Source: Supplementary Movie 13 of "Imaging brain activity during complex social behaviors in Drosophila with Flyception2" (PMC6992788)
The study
The authors built a system that follows a freely walking adult Drosophila with galvanometer mirrors and images its brain through a surgically made head window. They use it to record from chosen neurons in males at different stages of mating.

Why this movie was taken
It records GABAergic mAL neurons in a male paired with a female during copulation. The male carries R25E04-Gal4, UAS-GCaMP6s and UAS-myr-tdTomato. Panels, left to right: arena view (blue dot, tracked male; red dot, female; arena 44 × 40 mm); fly view, showing three retroreflective beads on the head coverslip; tdTomato (calcium-independent reference); GCaMP6s (brighter when calcium rises); tdTomato with the GCaMP6s/tdTomato ratio overlaid in rainbow pseudocolor on the segmented neurons. Head views are rotated and centred so the male faces the bottom. In this movie series a slashed-o marks frames excluded from quantification. Fluorescence was acquired at 50 Hz; the movie's playback rate and time span are not stated.

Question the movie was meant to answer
What does the calcium signal of mAL neurons do in each brain hemisphere while the male copulates?

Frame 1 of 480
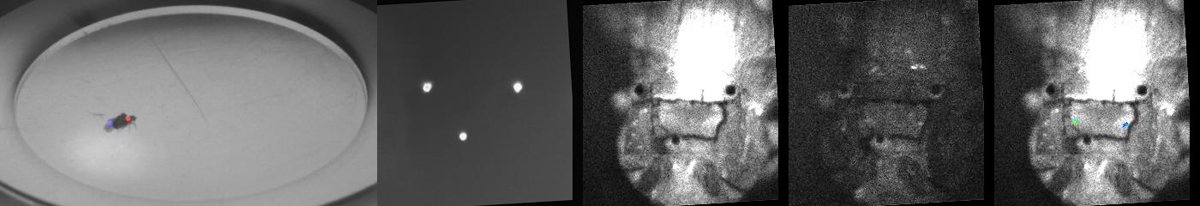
The system is the mAL cluster, GABAergic interneurons in each half of a male fly's brain. In other work, fruitless-expressing mAL neurons receive pheromone information, largely from taste receptors on the legs, and inhibit P1 neurons, which promote courtship. Excitation from female cues, arriving in parallel, competes with this inhibition at P1, so mAL acts as a brake on arousal. What the brake does once a male is already mating is the open question, because contact with the female continues after courtship itself has ended.

Here the male and female sit together in the arena, their markers almost touching, which fits copulation, although the genital coupling cannot be resolved. Through the rectangular head window, myr-tdTomato marks the membranes of R25E04 neurons but not their activity. The intense signal behind the window is probably non-neuronal, such as autofluorescent cuticle. GCaMP6s is dim in the window, with no obvious strong calcium response. The two small segmented mAL regions, one per hemisphere, differ: the ratio is intermediate on the male's right (if the view is not mirrored) and low on his left. Without a baseline, this could be unequal calcium or just unequal expression, depth or background; changes over time will be more informative.

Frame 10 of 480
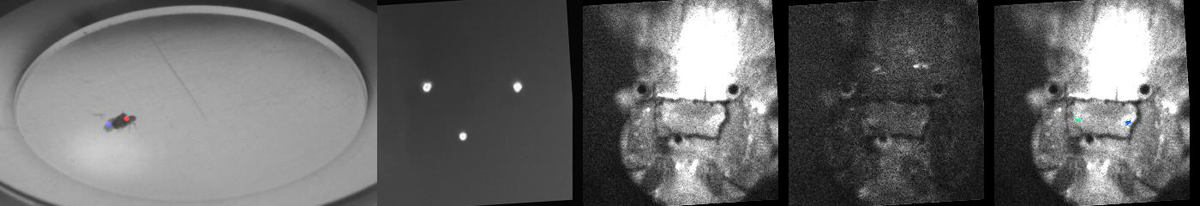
The mAL neurons show no clear calcium response over this interval, while the pair stays together in one spot, as expected during copulation. On the male's left, the ratio stays low throughout. On his right, it remains mostly intermediate, with a few high-ratio pixels appearing at the edge of the segmented patch and disappearing again, ending close to where it began. GCaMP6s shows no matching brightening in the window, and the segmented outline itself changes from frame to frame, so these pixels are more likely noise from dividing two dim signals at the patch border than bursts of firing. GCaMP6s also decays over hundreds of milliseconds or longer, too slowly for such flicker if these frames are close to the 50 Hz acquisition, though their spacing is unknown.

The hemispheric difference persists, which fits a fixed offset in expression, depth or background, but steady unequal activity remains possible. So far, continued contact with the female is not accompanied by an obvious surge in mAL activity.

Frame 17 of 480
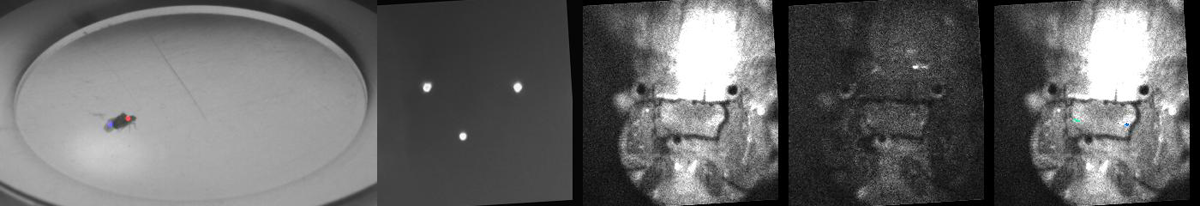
The mAL neurons again show no sustained calcium response while the male and female stay together in the same spot. Small ratio excursions now occur in both hemispheres. On the male's left, the ratio rises slightly from low and falls back more than once. On his right, high-ratio pixels appear at the lower edge of the patch, fade, reappear and are gone by the end. The two sides do not rise and fall together, and GCaMP6s shows no distinct local brightening with either.

A strong pheromonal drive shared by both clusters should raise both signals and outlast a single frame, given the slow decay of GCaMP6s. The uncoordinated flicker therefore fits measurement noise in small, dim regions better than a common input, although weak or one-sided activity cannot be excluded. The right side remains higher overall, so the offset persists, still without showing whether it reflects activity or expression. On this evidence, the mAL brake is not being visibly re-engaged by ongoing contact with the female.

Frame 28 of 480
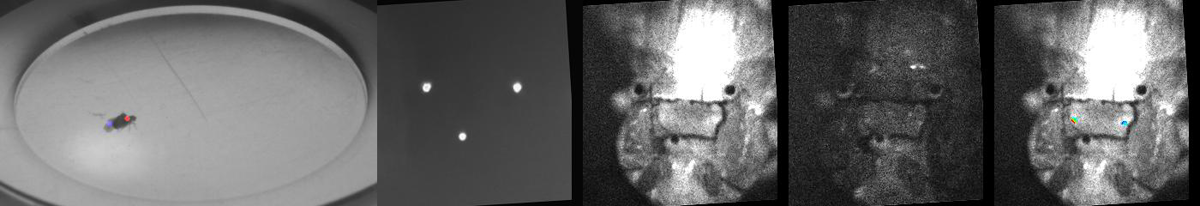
The mAL neurons still give no sustained calcium response while the pair stays in one place. For most of the interval, the male's right cluster keeps an intermediate ratio, with a few high-ratio edge pixels coming and going, and his left stays low.

In the last frame, both sides read slightly higher together: several high-ratio pixels appear along the edge of the right patch, and the left patch moves up within its low range. A shared rise is what common pheromonal input to both clusters would be expected to produce. However, the male's head also shifts slightly sideways at this frame, which moves the patches relative to the bright and dark edges of the window, so movement may contribute to the change. The rise is no larger than earlier excursions and has no clear GCaMP6s brightening behind it. A real calcium transient should persist into the following frames, given how slowly GCaMP6s decays. For now, continued contact with the female does not visibly recruit mAL inhibition.

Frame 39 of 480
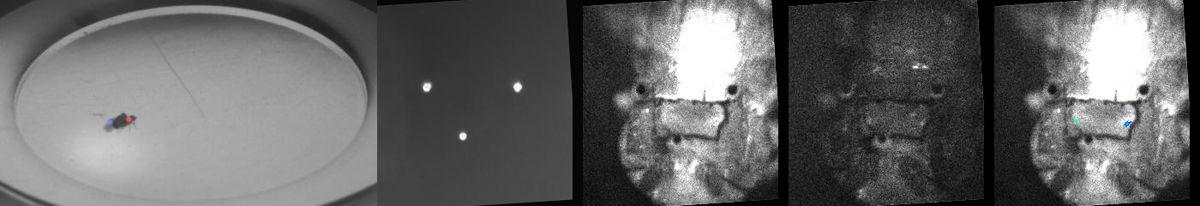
The mAL neurons did not follow the brief two-sided rise with a coordinated calcium response. On the male's left, the ratio was already back at its low level by frame 30. On his right, high-ratio pixels were still present then, but had gone by frame 32, leaving the patch at its intermediate level. The right-sided excursion therefore outlasted the single frame I described earlier, so a small one-sided calcium event is slightly more plausible. Still, GCaMP6s shows no clear matching brightening, and the excursion involves only a few pixels. Its abrupt loss would also be fast for GCaMP6s if the movie frames are close to the acquisition rate.

The hemispheres separating so quickly weakens the case for a common pheromonal input. Afterwards the left flickers up slightly and returns while the right stays steady. With the pair still together in one spot, mAL inhibition shows no visible sustained recruitment, and the right-left offset remains.

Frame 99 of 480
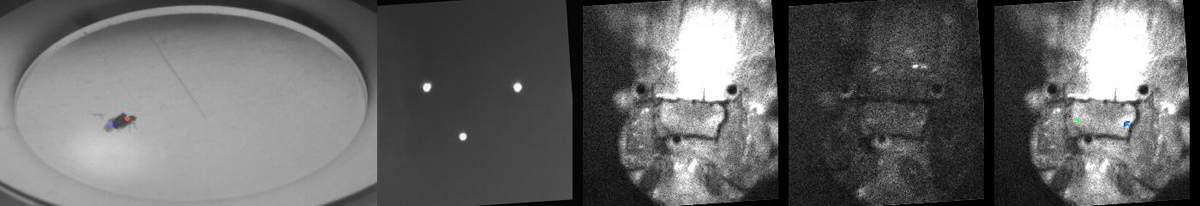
The mAL neurons keep the same low-activity pattern over this longer stretch, with no calcium rise shared by both hemispheres. On the male's right, the ratio reaches higher values near frame 49, returns to intermediate by frames 59 to 79, and is higher again at frame 99. On his left, it is low when the right first peaks, rises modestly at frame 59, then falls back. The two clusters therefore vary out of step, and GCaMP6s shows no clear local brightening with either.

The return of the right-sided excursions to the same intermediate level argues against a building response or a slow decline after an earlier one. The right-left offset has now lasted long enough to look like a fixed feature, probably expression or depth, though unequal tonic firing would look the same. The pair has hardly moved, so the male is probably still mating. Steady contact does not visibly strengthen mAL inhibition, but without a record from before mating, a constant raised level cannot be ruled out.

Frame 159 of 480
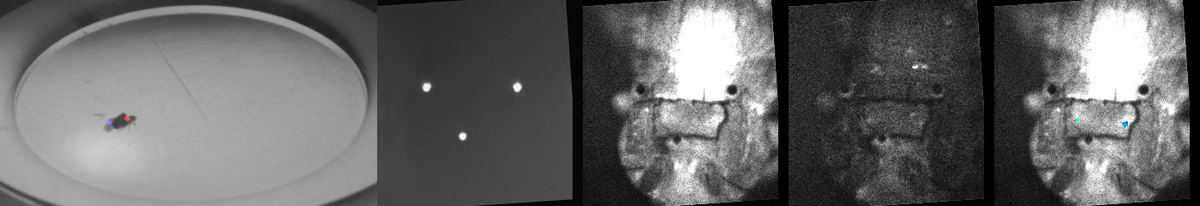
The mAL neurons on the male's left lose calcium signal in this stretch, while those on his right barely change. Averaged over frames, GCaMP6s stands out as a small spot at each segmented region. The left spot dims by about a sixth above its local surroundings between about frames 112 and 123 and stays dim through 159. The surrounding GCaMP6s and the other GCaMP6s spots in the window hold steady, and myr-tdTomato neither fades nor moves, so bleaching, a change in illumination or a shift of the whole head is an unlikely cause. A fall in left mAL calcium fits, although a slight local loss of focus could look similar. It would mean weaker, not stronger, inhibition of P1 on that side, while the pair holds its position.

The ratio flicker is a separate matter: the right reads high near 129 and drops back within single frames, and at 149 the left segmentation is nearly lost, partly because the spot is now dimmer. The myr-tdTomato signal is higher on the left, whereas GCaMP6s is about equal on the two sides. The low left ratio therefore comes mainly from its reference signal or background and does not show that the left neurons are less active.

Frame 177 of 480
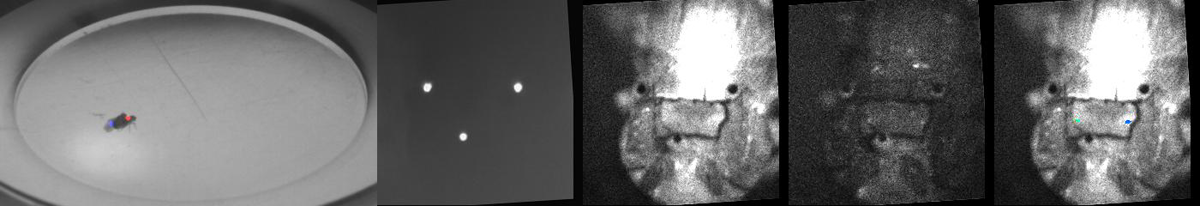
The mAL neurons on the male's left keep the dimmer GCaMP6s level reached earlier, with no sign yet of recovery, while the pair remains in one spot. On his right, the averaged GCaMP6s signal holds, and the ratio is intermediate until a few high-ratio pixels appear at the patch edge at frame 174; they are gone by 177. His left ratio stays low throughout, dipping slightly at frames 165 and 177, and does not join that excursion, which has no matching GCaMP6s brightening.

The segmented area on the left shrinks and spreads between frames although the surrounding tissue is stable, so neurons near the detection limit probably cause much of the ratio flicker, and a dimmer left spot would be lost more often. If the lasting dimming is a fall in calcium, the left mAL neurons are inhibiting P1 less than at the start of the movie. Ongoing contact recruits no visible mAL burst, although constant inhibition of P1 would escape this measurement.

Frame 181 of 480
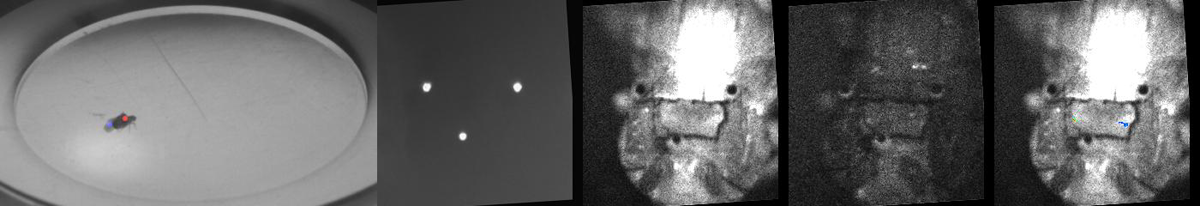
The mAL neurons show no new calcium response, and the pair stays together in one spot, as expected during copulation. On the male's left, the ratio rises slightly within its low range at frame 178 and is lower again at 180. On his right, it stays intermediate, then reads somewhat higher at 181, but by then the segmented patch has shrunk to a few pixels. GCaMP6s does not brighten in either region.

Frame 179 is marked as excluded and has no segmentation on either side, so it says nothing about firing. The myr-tdTomato tissue looks much the same in that frame, which suggests that the neurons barely stand out from the surrounding signal rather than that the brain moved or fell silent. With so few pixels on the right at 181, a single bright one can shift the ratio, so that rise is weak evidence for activity. Lasting recruitment of mAL inhibition is still not visible.

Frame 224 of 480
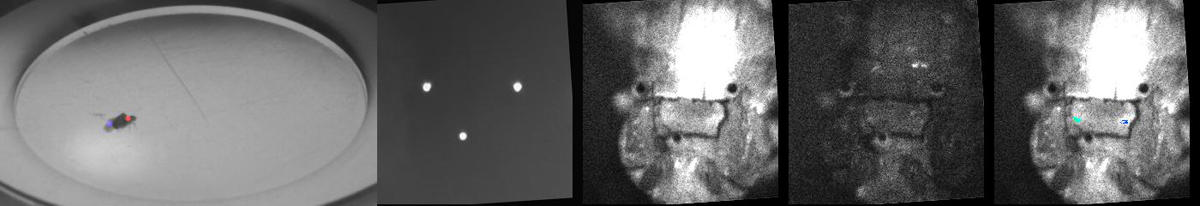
The mAL neurons on the male's left remain at a reduced calcium signal, with GCaMP6s about a fifth below its early level, while those on his right are close to theirs. This lasting one-sided difference matters more than the ratio flicker around it. On the right, the raised reading at frame 181 is gone by 188, when more of the patch is segmented again, which supports reading it as a few-pixel artefact. That side then stays intermediate, slightly higher around 203 to 210. His left ratio reads a little higher at 195 and is low again from 203; frame 223 is excluded. The myr-tdTomato tissue is stable and the pair holds its position, so movement of the whole brain is an unlikely cause.

A quiet brake would make sense here: in other work, removing a male's head during mating barely changes how long copulation lasts, so the nerve cord can sustain it without the brain [PMC5114013]. Inhibiting P1 may therefore matter little once mating is under way, although this movie does not test that.

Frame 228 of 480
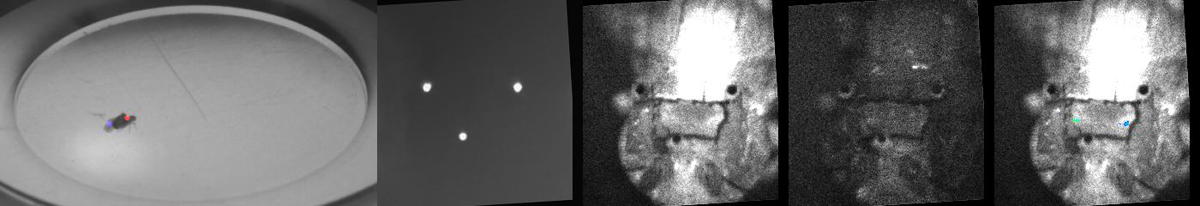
The mAL neurons show no sustained calcium response over these few frames, and the pair stays together in place. On the male's left, the ratio rises at frame 225 to nearly the level of his right cluster, the closest the two sides have come in this stretch, but it is low again at 226. On his right, a few high-ratio pixels appear at the patch edge at 227 and are gone by 228. That is also when the left segmentation drops out, so whether the left cluster shared that excursion cannot be judged.

GCaMP6s does not brighten visibly with either change, and the slow decay of the indicator makes such one-frame excursions unlikely to be firing if the frames are close to the acquisition rate. The brief convergence does show that noise alone can probably almost close the right-left gap in a single frame, so the offset is meaningful only as an average. Copulatory contact still produces no visible lasting recruitment of mAL inhibition.

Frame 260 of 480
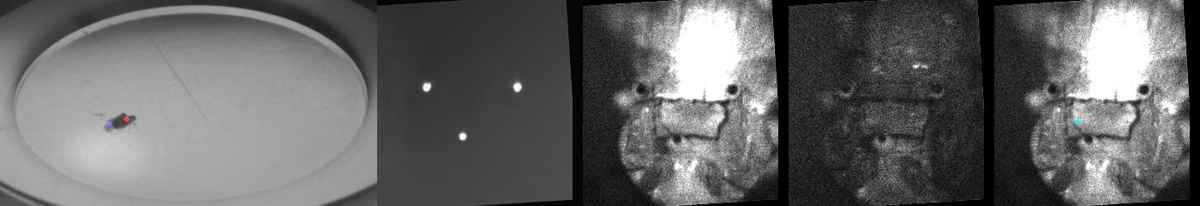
The mAL neurons on the male's left stay at their lowest calcium signal of the movie so far, with GCaMP6s nearly a quarter below its early level, and there is no response shared by both hemispheres. On the right, the ratio reads raised at frames 233, 239 and 244, but these are separate one- or two-frame excursions: it is back at its usual level at 235 and from 240 to 243. GCaMP6s slowly decays after a burst, so a single calcium rise across these frames would not drop out between them if the frames are near the acquisition rate. Right-sided GCaMP6s is not raised either; if anything it is slightly low. Detection noise at the patch edge is the better explanation.

His left cluster loses its segmentation at 249 and has at most a trace at 260, which suits its dimmer GCaMP6s signal; frames 247 and 255 are excluded and say nothing. The myr-tdTomato tissue is stable and the pair stays together in one spot, so neither brain movement nor a visible change in mating explains the low left signal.

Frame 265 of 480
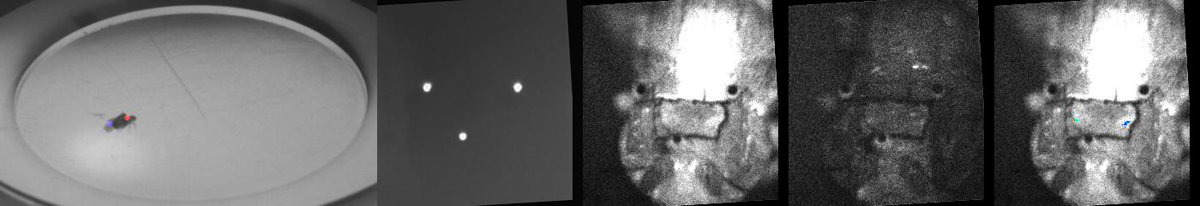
The mAL neurons again show no calcium response shared by both hemispheres while the pair holds its position, apparently still copulating. On the male's right, the ratio climbs to intermediate by 261, with a few higher pixels at 262 and 263, then drops most of the way back at 264. His left cluster, reduced to a trace at 260, is segmented again and reads low, so its dropout was lost detection rather than complete silence; averaged GCaMP6s there is still well below its early level over these few frames.

The right-sided climb spans consecutive frames, as a small calcium event could, but GCaMP6s does not visibly brighten, and the one-frame drop would be too fast for its decay if the frames are near the acquisition rate. Swings of this size come and go throughout the movie, which fits detection noise. Lasting recruitment of mAL inhibition remains unseen.

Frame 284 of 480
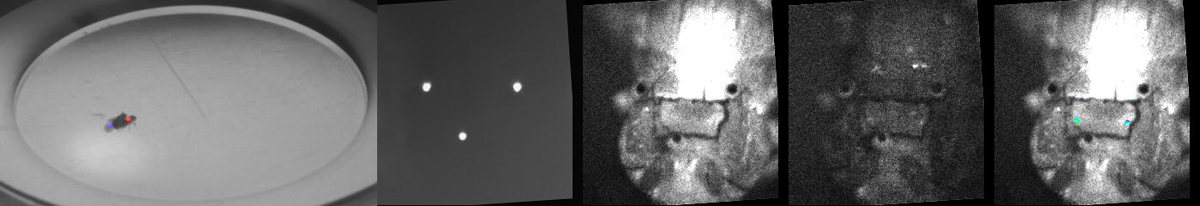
The mAL neurons on the male's left regain calcium signal here. Their averaged GCaMP6s climbs steadily across the interval, from about a quarter below its early level to within a few percent of it, while the right cluster changes little. The surrounding GCaMP6s does not follow, and myr-tdTomato keeps its shape and position, so a global change in illumination or brain movement does not explain the climb. Because the same spot dimmed and has now brightened again, bleaching cannot explain the earlier loss.

The ratio agrees. The left cluster is lowest at frames 271 and 275, when only a few pixels are segmented, returns to its usual low range by 278, and rises nearer the right cluster's level at 284. His right cluster dips at 268 and 278, then reads at the upper part of its intermediate range at 281, without a clear GCaMP6s rise. A pheromonal input shared by both clusters should raise both, so the left probably responds to one-sided input or to loss of inhibition on that side; a local return to focus remains possible. The pair has not visibly changed position, so nothing in its behaviour marks the moment.

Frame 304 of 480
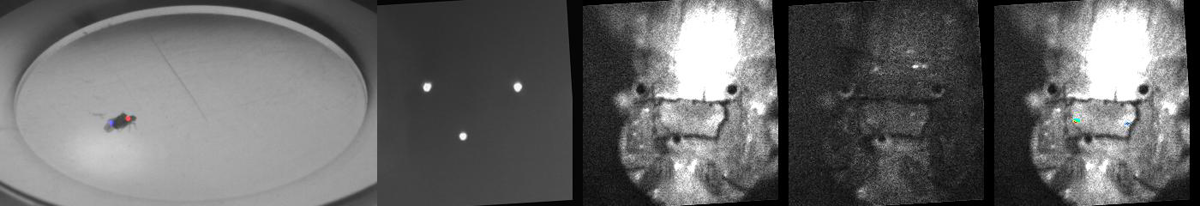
The mAL neurons on the male's left complete their recovery: averaged GCaMP6s reaches the level it had at the start of the movie, and the left ratio stays in the upper part of its range at 284, 287, 291 and 294 before easing back by 297. The left rise at 284 was therefore not a one-frame event. Because GCaMP6s itself brightened, with myr-tdTomato tissue in place, a return of calcium in these neurons is more likely than a change in the reference signal.

His right cluster reads highest at 291 and 294, then falls to its usual intermediate level by 297. The two sides are thus both raised around 291, but averaged GCaMP6s on the right is hardly above its earlier level, and a thin strip of edge pixels carries its ratio, so a shared pheromonal response is not established. The left segmentation spreads at 301 and shrinks to a few pixels by 304, as regions near the detection limit do. The pair remains together. The left signal has returned to its starting level rather than exceeded it, so this is not a surge of mAL inhibition.

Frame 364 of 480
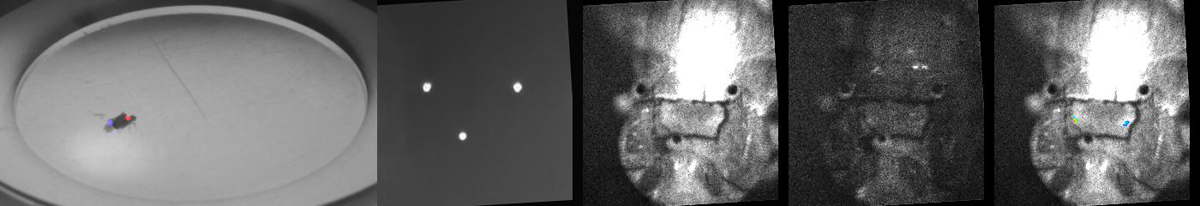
The mAL neurons on the male's left keep most of their recovered calcium signal, with averaged GCaMP6s near its early level until about frame 334 and slightly lower by 364. The right cluster shows no comparable change. The left ratio reads high in its range at 314 and 324, within a well-segmented patch, but it is low at 316, 322 and 323, so these are separate peaks on a raised level and not one climb. It is lower at 334 and stays mostly low through 364.

Single-frame peaks are too brief for GCaMP6s if the frames are near the acquisition rate, so the slow level carries the physiology better than the peaks do. His right cluster stays near intermediate through most of the interval and gains a few high-ratio pixels again at 364, when the left is low. With the pair unmoved and myr-tdTomato tissue stable, neither a visible change in mating nor brain movement explains these changes. The left mAL neurons are probably as active as at the start, with no surge above that level.

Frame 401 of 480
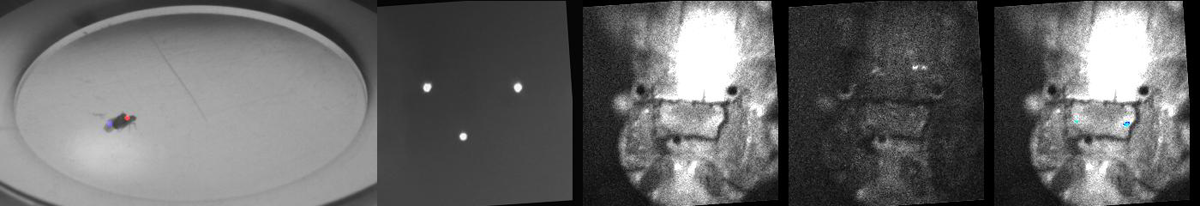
The mAL neurons show no shared calcium rise while the pair holds its position, apparently still copulating. The male's right cluster loses its high-ratio pixels after frame 364 and settles toward the lower part of its intermediate range, apart from a brief edge pixel near 389. His left cluster stays low through 395, even when its segmented patch is largest at 376, then reads slightly higher at 401. The two sides therefore end closer together, but by moving in opposite directions, which common pheromonal input would not be expected to cause.

The right-sided decline is more gradual than the usual flicker, as a small calcium signal decaying could be. However, few pixels carry it, GCaMP6s shows no clear matching dimming, and the level reached is not new, so noise remains likelier. With myr-tdTomato tissue stable, brain movement is an unlikely cause. The mAL brake still shows no visible lasting recruitment during contact.

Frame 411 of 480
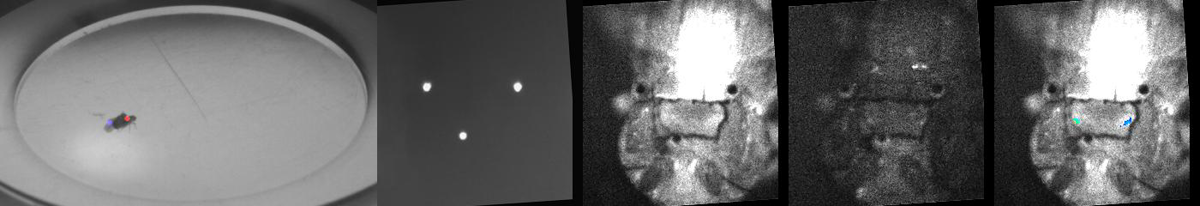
The mAL clusters draw apart again without a shared calcium response, so the slight convergence at frame 401 was not the start of common recruitment. The male's left cluster is back at its low ratio by 403, when only a few pixels are segmented, and stays low as its patch enlarges again from 406 to 411. His right cluster shows a few higher pixels at 404 and 409, with a lower reading between them at 408, but most of its patch stays in the lower part of its intermediate range.

Those edge pixels are therefore not a recovery of calcium. Averaged GCaMP6s on the right is about a tenth below its earlier level, a small difference that could be a slight fall in activity or noise. The left signal is also somewhat below its recovered level. The myr-tdTomato tissue holds its place, so brain movement is an unlikely cause. The pair has not moved, and probable copulation still brings no visible, lasting engagement of the mAL brake.

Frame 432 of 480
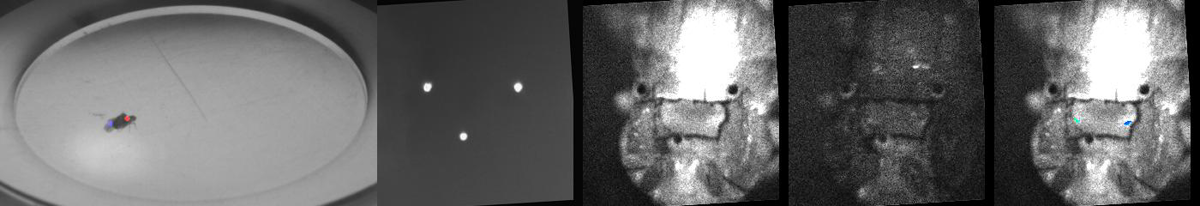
The mAL neurons show no calcium response in either hemisphere here, and the male's right cluster is unusually steady, holding an intermediate ratio without the high-ratio edge pixels seen earlier. His left cluster stays low, reading only slightly higher at frame 425, while its segmented patch shrinks to a few pixels at 415, 421 and 429 and enlarges again between them. Because the low ratio survives these changes in patch size, the right-left offset does not depend on how many pixels are detected. It fits a higher reference signal on the left better than weaker firing there, since GCaMP6s stands out from its surroundings at least as much on the left as on the right.

Averaged GCaMP6s holds steady in both clusters, and the myr-tdTomato tissue stays in place, so the left patch probably comes and goes through marginal detection rather than firing or brain movement. The pair has not moved. Probable copulation continues without visible phasic recruitment of mAL inhibition, although constant low-level inhibition of P1 would look the same.

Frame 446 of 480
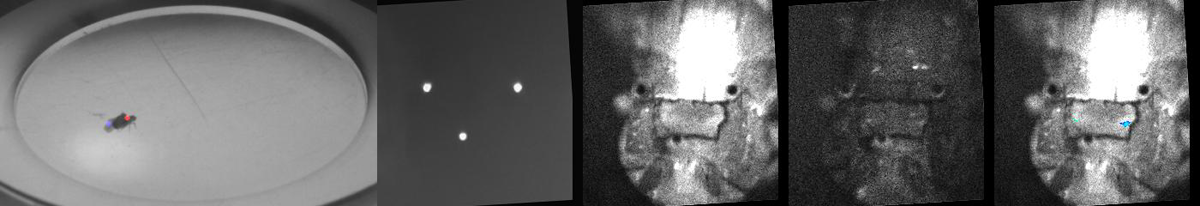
The mAL neurons show no calcium rise that GCaMP6s supports, and the two hemispheres again do not respond together. On the male's left, the ratio reads higher at 446 in a well-segmented patch, but it reached about the same level at 438 and 443 and fell to its lower range at 442, and averaged GCaMP6s there stays flat through the interval. This is flicker around a steady level, not a developing rise.

His right cluster leaves its recent steady level, with many high-ratio pixels at 436 and raised readings at 440, 444 and 445, then is back near intermediate at 446, when only a few pixels remain. GCaMP6s on that side does not brighten with them, and its slow decay makes such interrupted excursions unlikely to be firing if the frames are near the acquisition rate. The myr-tdTomato tissue stays in place and the pair has not moved, so neither brain movement nor a visible change in mating accounts for them. Shared, lasting recruitment of mAL inhibition remains unseen.

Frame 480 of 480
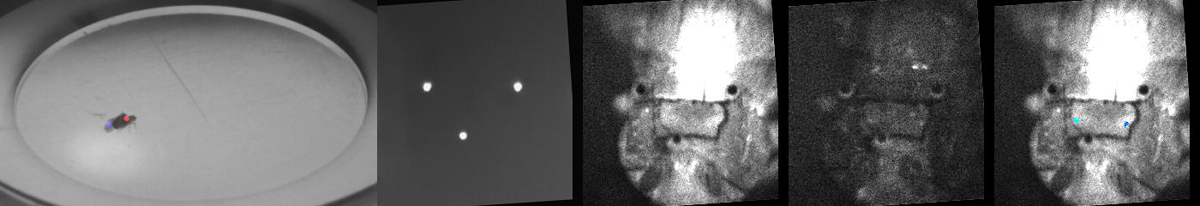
The mAL neurons on the male's left end the movie with a reduced calcium signal again: averaged GCaMP6s slips from about frame 446 to nearly a fifth below its early level and stays there to 480. The left ratio and its segmented patch shrink with it, the ratio being low from 457 onward. His right cluster stays around intermediate, slightly higher near 463 and in the lower part of that range at 480, with little change in its GCaMP6s. Frames 456 and 474, excluded and unsegmented, say nothing about firing.

Over the whole movie, the left signal therefore falls, recovers fully and then declines, while the right drifts only slightly, although the pair stays together throughout, apparently copulating. A fall that reverses is not bleaching, and myr-tdTomato tissue stays in place. One-sided modulation of mAL calcium is the likeliest reading, though a local change of focus is not excluded. At no point does contact with the female drive mAL above its starting level. Without a pre-mating baseline, constant inhibition of P1 remains possible, and the low left ratio mainly reflects a higher reference signal there.

